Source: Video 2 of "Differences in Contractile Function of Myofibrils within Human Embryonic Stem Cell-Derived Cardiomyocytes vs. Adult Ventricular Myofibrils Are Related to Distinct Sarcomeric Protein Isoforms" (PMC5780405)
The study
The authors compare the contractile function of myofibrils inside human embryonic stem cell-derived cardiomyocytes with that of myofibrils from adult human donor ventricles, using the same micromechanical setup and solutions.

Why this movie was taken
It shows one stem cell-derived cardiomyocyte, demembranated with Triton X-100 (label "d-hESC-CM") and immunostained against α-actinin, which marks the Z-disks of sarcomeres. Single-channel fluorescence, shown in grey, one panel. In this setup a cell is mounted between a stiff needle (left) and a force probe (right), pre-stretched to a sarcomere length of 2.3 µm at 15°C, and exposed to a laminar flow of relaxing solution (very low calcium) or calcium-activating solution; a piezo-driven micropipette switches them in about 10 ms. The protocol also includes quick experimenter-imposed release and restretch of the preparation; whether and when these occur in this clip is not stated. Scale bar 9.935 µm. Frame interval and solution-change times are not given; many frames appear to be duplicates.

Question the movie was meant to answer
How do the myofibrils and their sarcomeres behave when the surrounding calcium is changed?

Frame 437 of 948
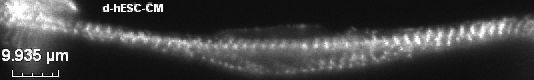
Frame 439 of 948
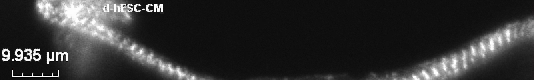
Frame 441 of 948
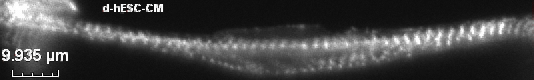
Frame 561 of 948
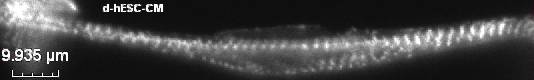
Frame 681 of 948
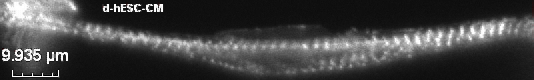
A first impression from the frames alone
The cell keeps a memory of the contraction after the probe has returned. Seen: the probe end is back at its starting position by about frame 837, yet at frame 947 the nuclear-edge sarcomeres are still about 5% short and the middle lies about 0.5 µm nearer the probe. In the close-up, the small spot under the needle-side bundle has made up less than half of its shift. Inference: slow titin re-centring, lingering cross-bridges, or a lasting rearrangement could each leave this. The clip may simply end too soon.

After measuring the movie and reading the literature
Heart cell only half returns after relaxing
About 4 seconds after calcium was removed, the sarcomeres of one skinned stem cell-derived heart cell had gone only about half-way back to their starting positions and were still creeping; one adult fibre bundle also stayed displaced, but most of a second stem cell-derived cell returned.

After calcium removal, one skinned stem cell-derived cardiomyocyte did not go straight back to its starting shape. Its middle lay 1.0-1.2 um nearer the probe at the end of activation and still 0.5-0.6 um nearer at the end of the clip; noise is below 0.01 um. The nuclear-edge segment stayed 4.5% short and the needle-side bundle 1.1% long. The first reader's numbers hold, with one correction: the probe-side bundle is home along the axis only, and about 0.4 um off sideways.

What cannot be tested comes first. There is one contraction per preparation, no long rest, no inhibitor and no titin label, and this cell's force is not plotted. Cause and permanence are therefore open.

What is seen: the residue is the whole active displacement pattern at half size (slope 0.50, r 0.995), so the nuclear edge is merely where strain was largest. Local strain is less simple: 56-63% is retained from x=60 to 380, only 23-34% nearer the probe. The cell is still creeping back at 0.02-0.03 um/s, and equally plausible fits forecast 0.14 to 0.54 um at 30 s. 'Memory' is stronger than about 3.8 s of record allows; that time is inferred from Figure 1C. The slack-restretch before activation left at most 0.06 um.

Count: 2 of 3 mounted preparations keep a large residue. In the adult bundle, needle-side bands stay displaced by +0.7 to +1.0 um, and mid-bundle spacing falls from 2.24 to 2.10 um, with the probe edge back within 0.2 px and force about at its starting level. A 0.1 um needle offset contributes little. Against: the second stem cell-derived cell overshot and retained only 1-14% along most of its length, though 28-55% (about 0.1 um) at its probe end.

Favoured, about 50% and inferred: slow passive creep of weaker series segments stretched during isometric force. Against a simple mount failure, the glue patch recovered about three quarters and the other cell's attachment moved about 1 um and returned. Titin re-centring remains an equal fit in kind; lingering cross-bridges are less likely.

The source paper describes sarcomere lengthening on relaxation but no incomplete return was found in its text, Figures 1 and 4 or the supplement. The nearest study opened found passive lengths preserved after cycles within 0.2 um in skeletal myofibrils. What is left is a small, real, preparation-dependent residue: mainly a caution for repeated activations.

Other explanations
1. Slow titin re-centring or refolding inside sarcomeres (~20%): fits the creep equally well; only Z-disks are labelled, so it cannot be separated from the favoured account. 
2. Lingering cross-bridges or incomplete calcium washout (~12%). For: still-falling tail; the d-hESC-CM trace in Figure 1C ends at about 9-10 kPa by eye against 7 kPa passive, but that is the Video 3 cell, which mostly returned. Against: Video 4's force trace ends about at its passive start and its probe edge is home within ~0.2 px while its pattern stays displaced; a probe reading this coarse cannot exclude up to roughly a tenth of the active force. Video 2 itself has no force data. 
3. Lasting damage or slip as the main cause (~15%): the plateau fit allows it; the better two-decay fit does not need it. 
4. Imaging, drift or flow artefact (~3%): label fixed, patch correlations mostly 0.95-1.00, same solution at both ends. Sideways 0.4 um change at the right end is unexplained (probe, focus or flow).

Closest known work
Nearest, opened: PMC10808998 (part read): rabbit psoas myofibrils, three isometric activation-deactivation cycles; passive lengths before and after agree (slope ~1, r2 0.88, 0.86, 0.83), mostly within +-0.2 um. Same: before/after comparison at fixed length. Differs: skeletal, steady states, tolerance larger than most residues here (0.16-0.37 um per spot gap at the nuclear edge), no creep time course. 
PMC7932984 (opened, passages): relaxation begins with give of weak sarcomeres and inter-sarcomere dynamics; no residual reported in the passages read. 
PMC9092595 (opened, passages): passive force enhancement after active STRETCH, lasting minutes, linked to titin; history dependence of force, not of positions after isometric contraction. 
PMC13574337: opening only, sarcomere heterogeneity in hiPSC-CMs. 
Left as new: a measured half-returned Z-disk map in one d-hESC-CM and one adult human bundle, not in a second d-hESC-CM.

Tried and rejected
Display drift. Passive slack-restretch as cause. 'Special to the nuclear edge'. 'Only in immature cells' (adult bundle). 'Permanent' (model-dependent). My earlier 'one mode, ~50% everywhere' for strain: rejected beyond x=380. Patch tracking in Video 4 slipped by a sarcomere, so ordered band positions were used, assuming no band was miscounted. Video 3 micrometre values were computed with 148 px per bar; the bar is ~140 px, so they are ~6% low; fractions are unaffected. Needle-tip patch in Video 2 was ambiguous (-0.15 um) and not used.

